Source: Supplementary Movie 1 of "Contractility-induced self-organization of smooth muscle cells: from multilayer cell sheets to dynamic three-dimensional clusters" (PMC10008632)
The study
The authors grow bovine aortic smooth muscle cells, which are contractile cells from the artery wall, on flat surfaces. They film the cell layers by time-lapse microscopy and use physical models to ask how the cells' organization changes and which forces are involved.

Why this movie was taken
It is the general overview movie of the culture. The text cites it for cells on fibronectin-coated flat glass at high cell density; the exact seeding density of this field and the time since seeding are not stated. No drug treatment is mentioned for it. It is a single greyscale panel of transmitted light (phase contrast, 10X objective) with no fluorescent marker, so brightness reflects optical contrast and thickness, not a particular protein. The printed clock, in hours and minutes, runs from 00:00 to 15:40 h over 48 frames, which fits one frame every 20 min. Scale bar 100 µm.

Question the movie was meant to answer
How do the arrangement and shape of the cell layer change, if at all, over about 16 hours?

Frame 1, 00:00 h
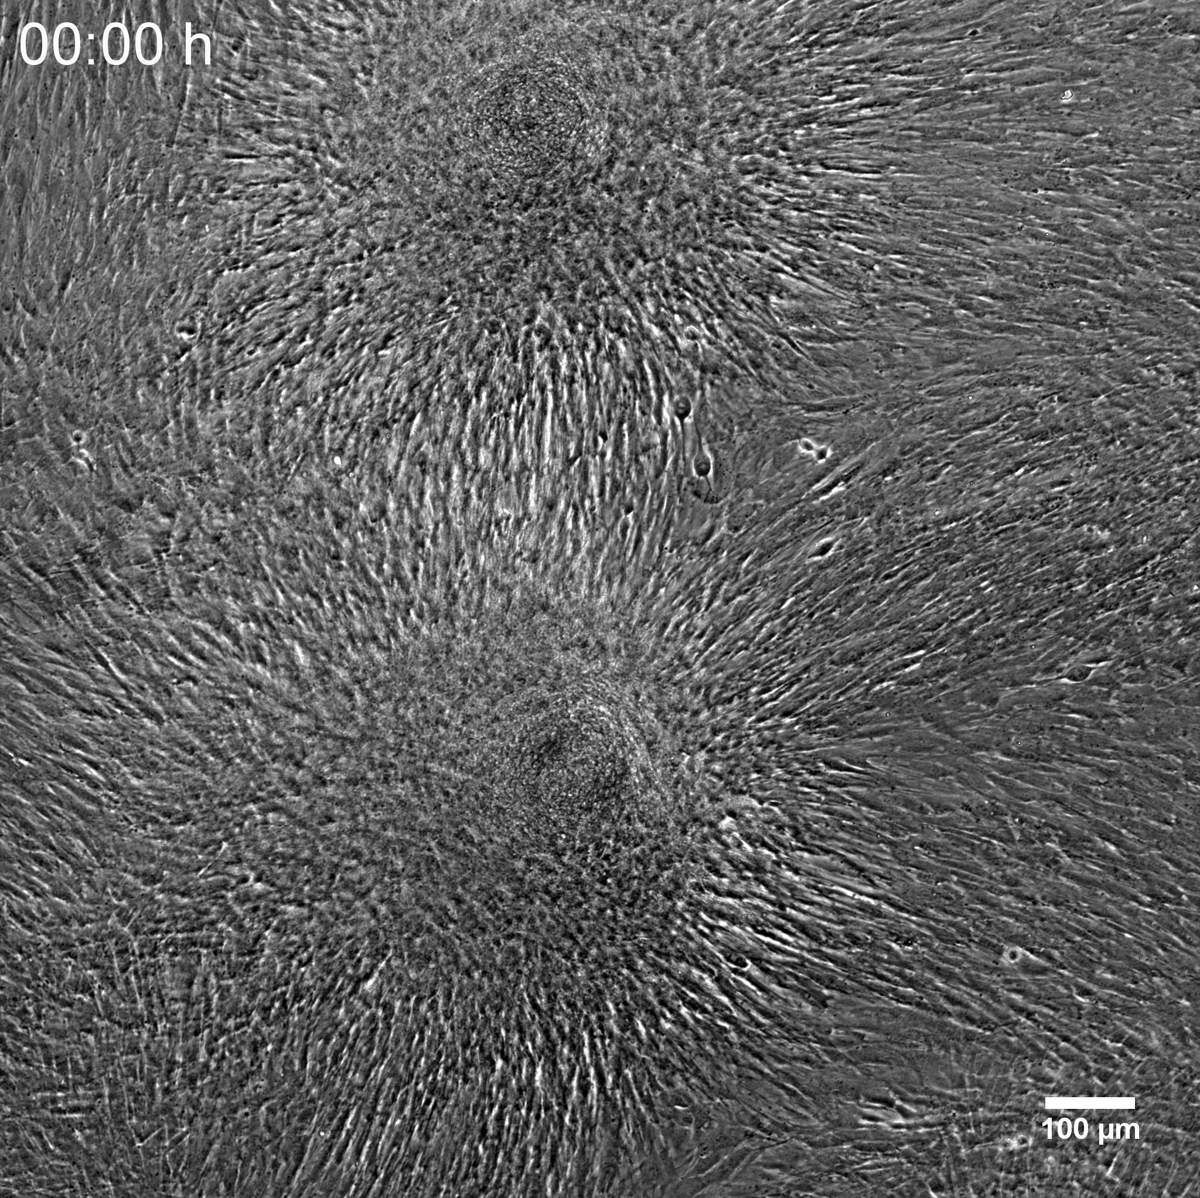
Bovine aortic smooth muscle cells make up this culture: spindle-shaped contractile cells that grip fibronectin through integrin adhesions and pull on it, and on each other, with actomyosin. In the artery wall, such cells set vessel tone. In dense culture they are known to align with their neighbours like a nematic liquid crystal, to secrete matrix and to pile into "hills and valleys". The movie asks whether a crowded layer under its own tension keeps its arrangement or reshapes itself over about 16 hours.

The layer is already confluent and far from uniform. Cells have gathered into two mounds about 700 µm apart, whose centres are so thick that individual outlines dissolve into grain. Around each mound, elongated cells point inward like the arms of an aster, and between the two they run from one to the other as a continuous bridge. Farther out, to the right, cells lie flatter, in long parallel streams. At lower left, crossed orientations suggest overlapping layers.

The radial order probably reflects contractile mounds drawing their surroundings inward, with the bridge under tension, but a single frame cannot separate pulling from crowding, local proliferation or migration up onto the mounds. Phase contrast indicates thickness only roughly and does not measure force.

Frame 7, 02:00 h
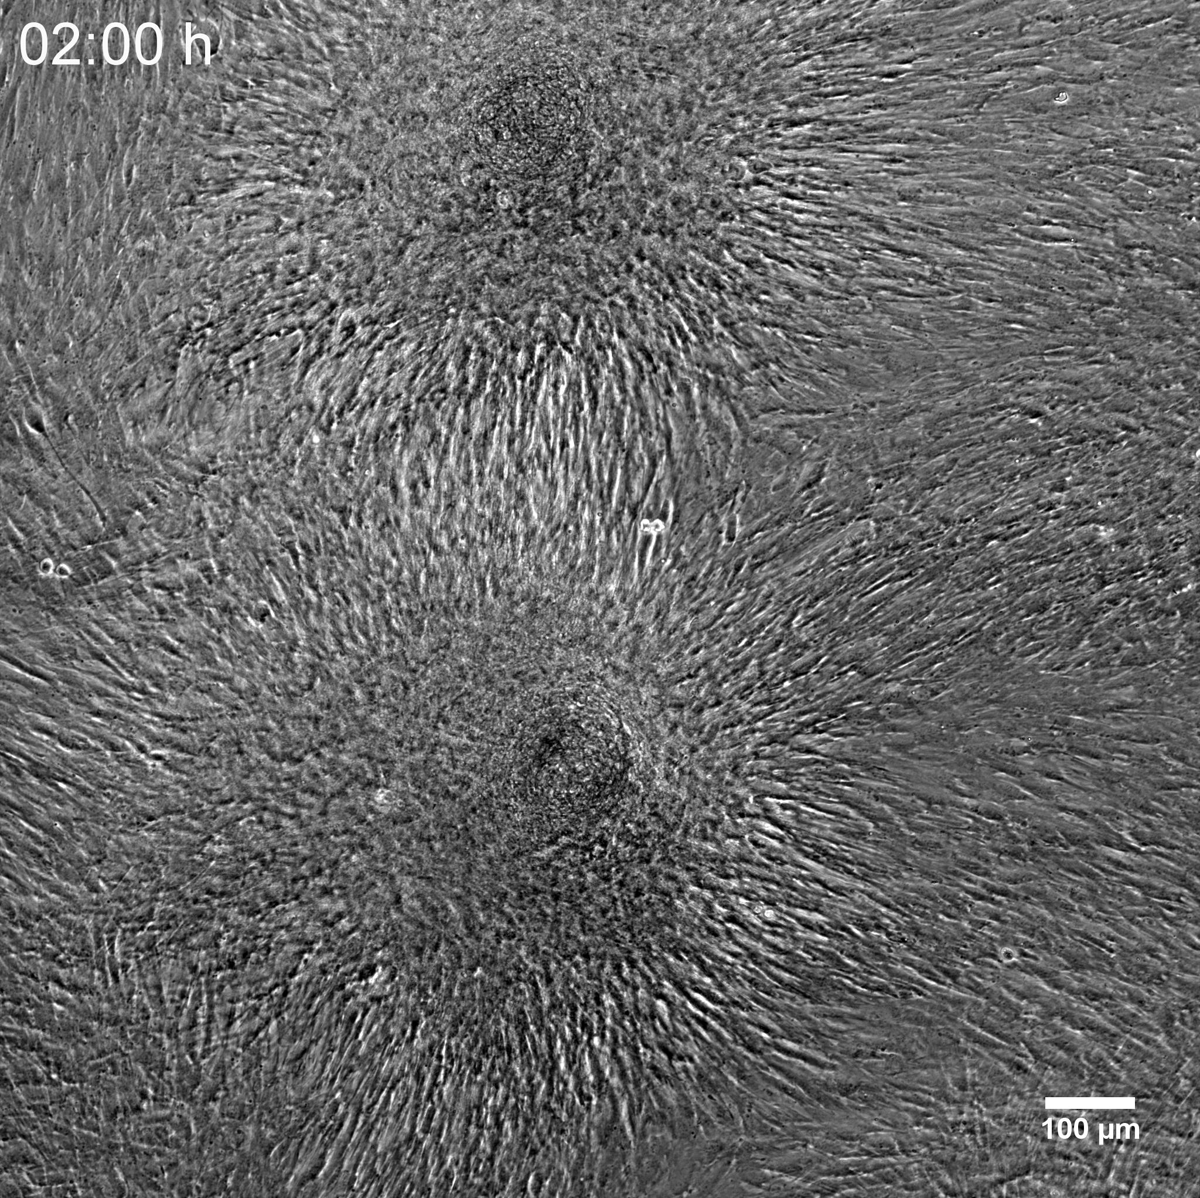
The crowded layer keeps its arrangement while individual cells continue to cycle. At the right margin of the bridge, one cell withdraws its elongated form, rounds up over roughly 01:00 to 01:40, and by 02:00 is a pair of round daughters, the signature of mitosis. A similar pair lies near the left edge. Confluence has therefore not arrested all growth, and division may slowly add to crowding, though two pairs say little about the overall rate. The daughters on the bridge sit side by side across the local cell axis rather than along it.

Both mounds hold their positions, and the arms and bridge remain radial, so any inward pull is nearly balanced by adhesion and resistance from the surrounding layer, or acts too slowly to see in two hours. Both cores look darker and more sharply outlined, which could reflect early compaction or thickening, but a focus shift could produce the same change.

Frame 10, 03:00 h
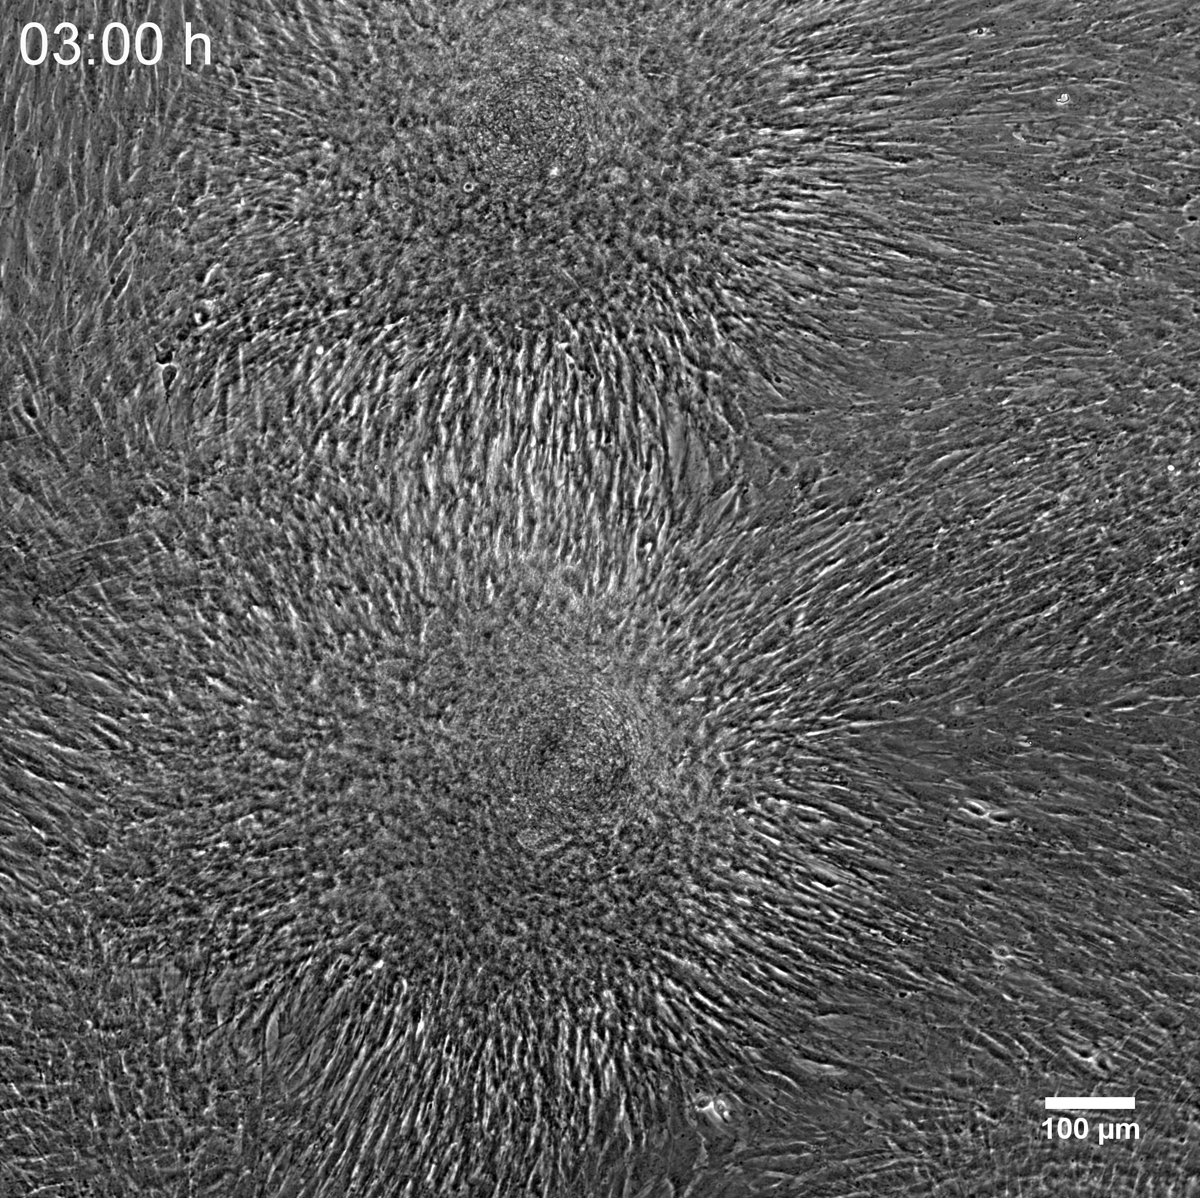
The dividing cells return to the layer while most of the tissue around them keeps its pattern. At the left edge, the two daughters have already stretched into end-to-end spindles by 02:20 and blend into their neighbours by 02:40. The bridge daughters lose their bright rounded outlines after 02:20, and by 03:00 no round pair remains there, although those two are harder to follow. In the right-hand stream another cell is round at 02:20 and 02:40 and by 03:00 has become two elongating daughters lying end to end along the stream. The daughters have probably rebuilt integrin adhesions and flattened among their neighbours, which would let the layer gain cells without a lasting defect.

The mounds have not moved, and the arms and bridge stay radial, so forces across the layer still look close to balance. At the lower-left foot of the lower mound, however, one or two unusually smooth, flat cells appear among the textured arms from about 02:20, a first hint of local thinning or spreading. Both cores have lost the dark appearance of 02:00 while the surrounding cells look crisper, so that darkening was more likely focus than compaction.

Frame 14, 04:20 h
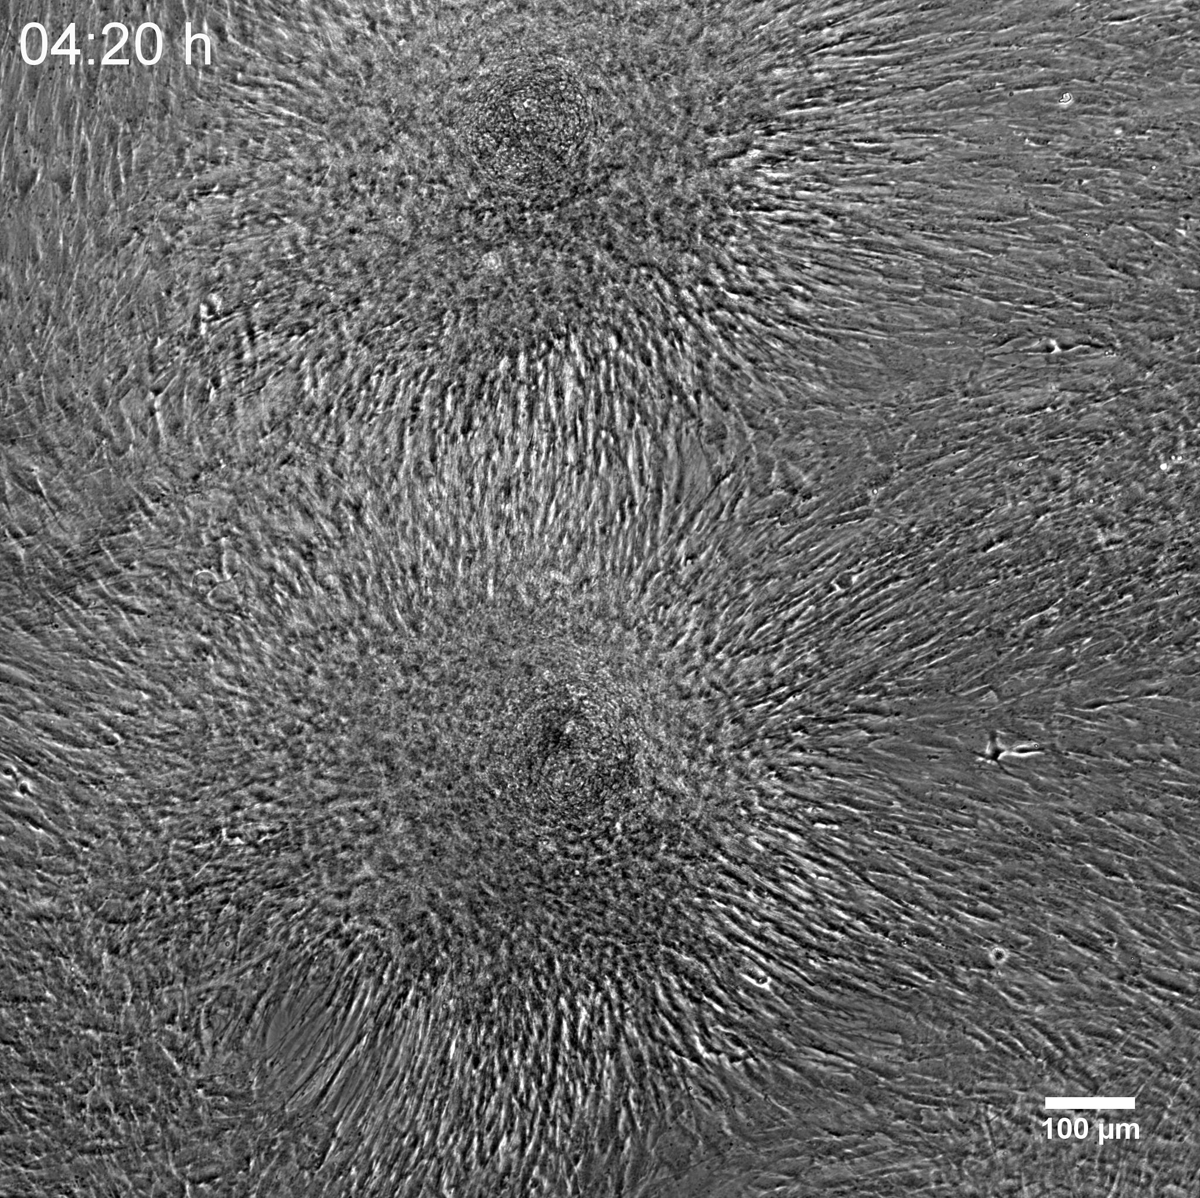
Division continues in the flatter stream beside the mounds, and the stream's alignment survives it. Near its outer edge, one cell is round at 03:20, is a pair of bright bodies lying roughly along the stream at 03:40, and is drawn out along the stream within the layer by 04:00. A second cell draws in at 03:40, is round at 04:00, and by 04:20 has given way to two touching bodies, one already a spindle parallel to its neighbours and the other with several short processes, so it has probably divided too. Neighbouring cells and oriented matrix probably guide that regrowth, which would explain how turnover leaves the order intact.

The two mounds stay in place with radial arms. Their cores look darker again, but this comes and goes and the bridge loses crispness at the same time, so focus remains the likelier cause. At the lower-left foot of the lower mound, the smooth patch, only a few cells wide at 03:20, becomes a distinct zone of long, flat cells by 04:20. Those cells may be stretching or spreading under tension, but thickness alone cannot show this.

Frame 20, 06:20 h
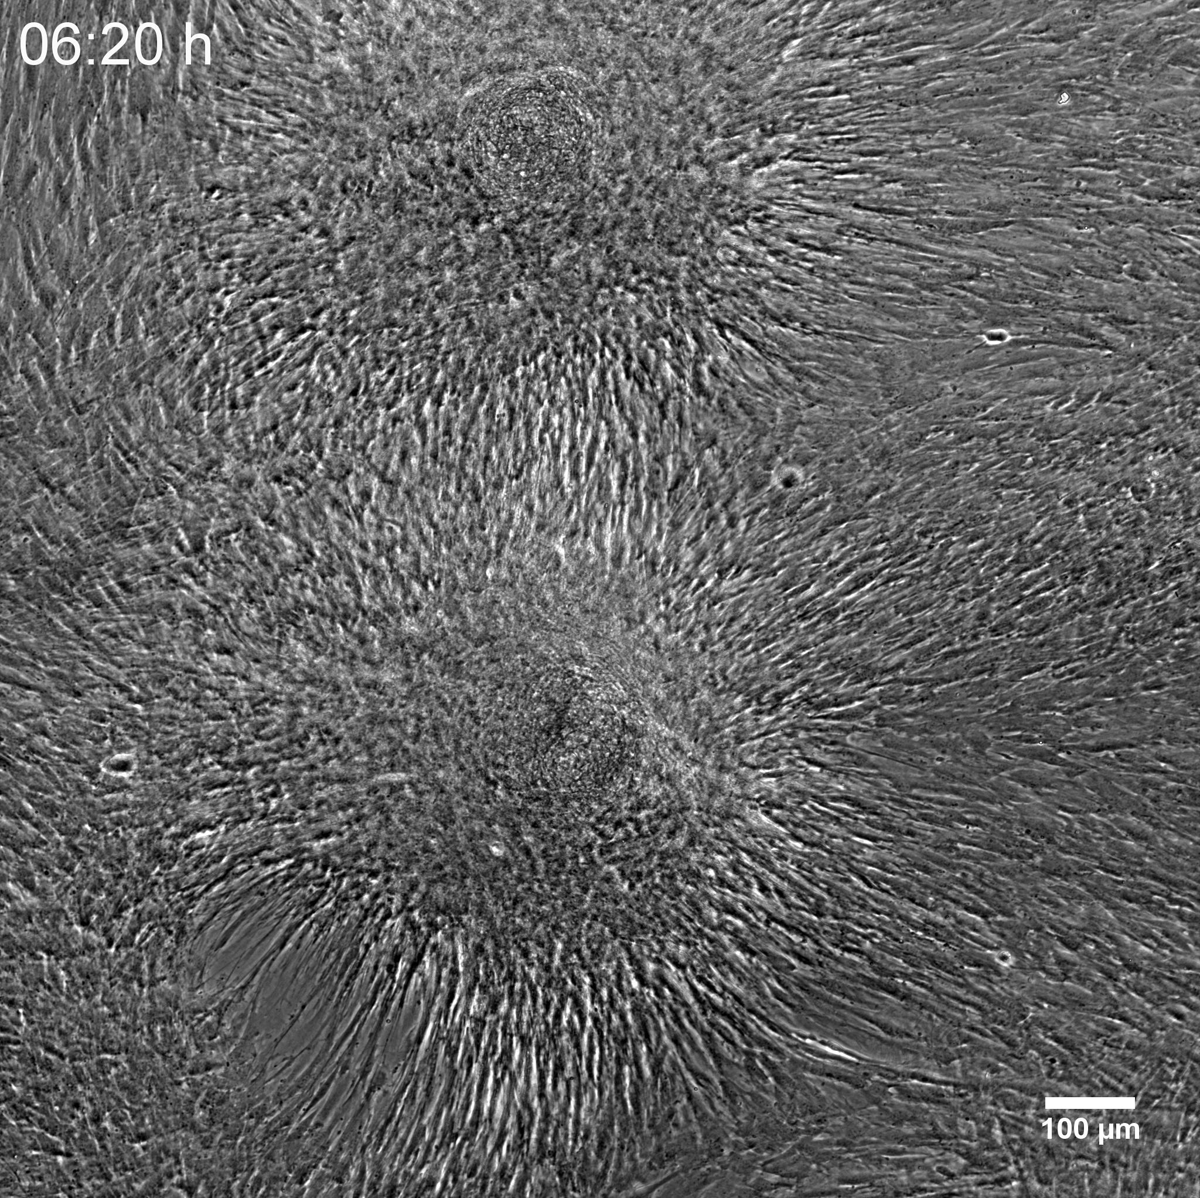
The layer now reshapes locally at the foot of the lower mound, while both mound cores stay in place. At the lower-left foot the smooth patch widens steadily, its smoothest part growing about sixfold, from roughly 1,200 to 7,600 µm², and the thick, textured tissue beside it draws back toward the core. Thin strands still cross the patch, so flattened cells probably cover it, though bare substrate cannot be excluded. A smaller thin zone opens at the lower-right foot, bordered by long, taut-looking cells. Steady growth at one site argues against focus change. The mound and its arms are probably pulling cells inward faster than division or spreading refills the periphery. Directed migration onto the mound, without much pulling, could also thin its foot.

Division continues alongside: rounded cells appear on the arms and streams, especially from 05:00, and some are gone within 20 to 40 min. By 06:20 a compact, elongated body lies along the upper right stream, probably a dividing cell, so crowding and local thinning coexist.

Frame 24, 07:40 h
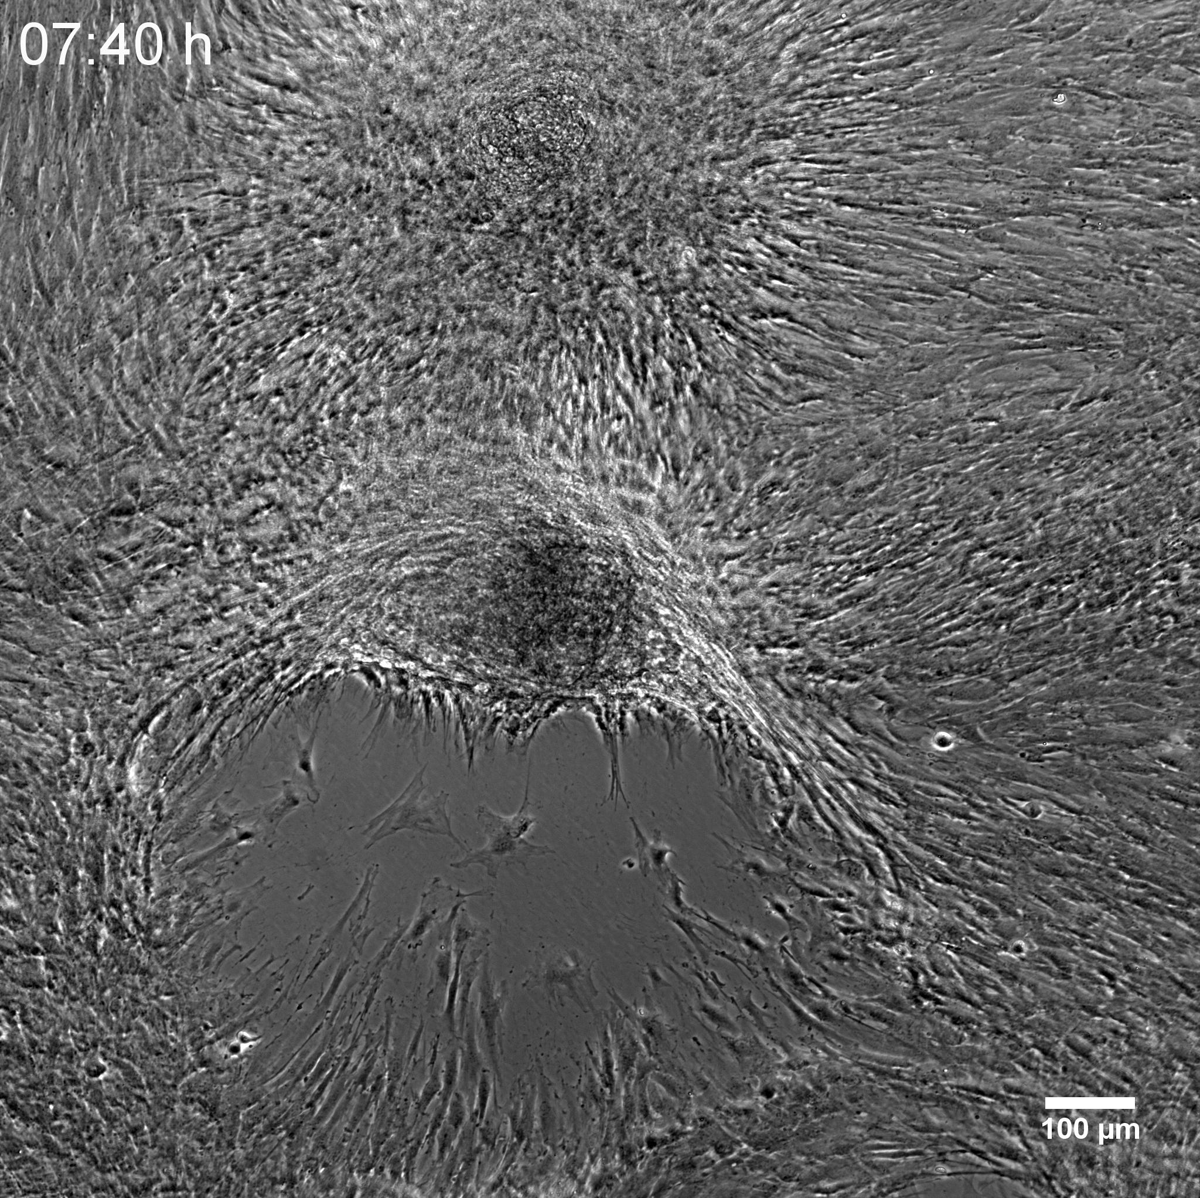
The layer fails under its own tension: a sheet of smooth muscle cells tears from the glass at the lower mound's foot and recoils into the core. Detachment starts at the widened lower-left patch by 06:40, when its inner margin sharpens, the smooth area more than doubles and a ribbon of loosened tissue gathers along its side. By 07:00 a thick, folded rim borders the gap, and by 07:20 the rim has cut across most of the lower arms. It then retreats up to roughly 200 µm in 20 min, too fast for ordinary crawling, which favours tension stored in the sheet over migration onto the mound. Actomyosin probably built that tension, but stretched matrix could hold it: detached fibroblast sheets still shrink when actin remodelling is blocked (PMC13274700).

Thin cells first span the gap, then scattered ones stay behind, still spread on the glass. The break therefore probably ran partly between cell layers, sparing some basal adhesions. The core, unbalanced on its freed side, shifts about 150 µm toward the upper mound, which holds still, and cells along the rim now run parallel to it. With this displacement, the core's darkening probably reflects real thickening. The earlier near-balance thus hid substantial tension, and the widening patch was probably an early stage of failure.

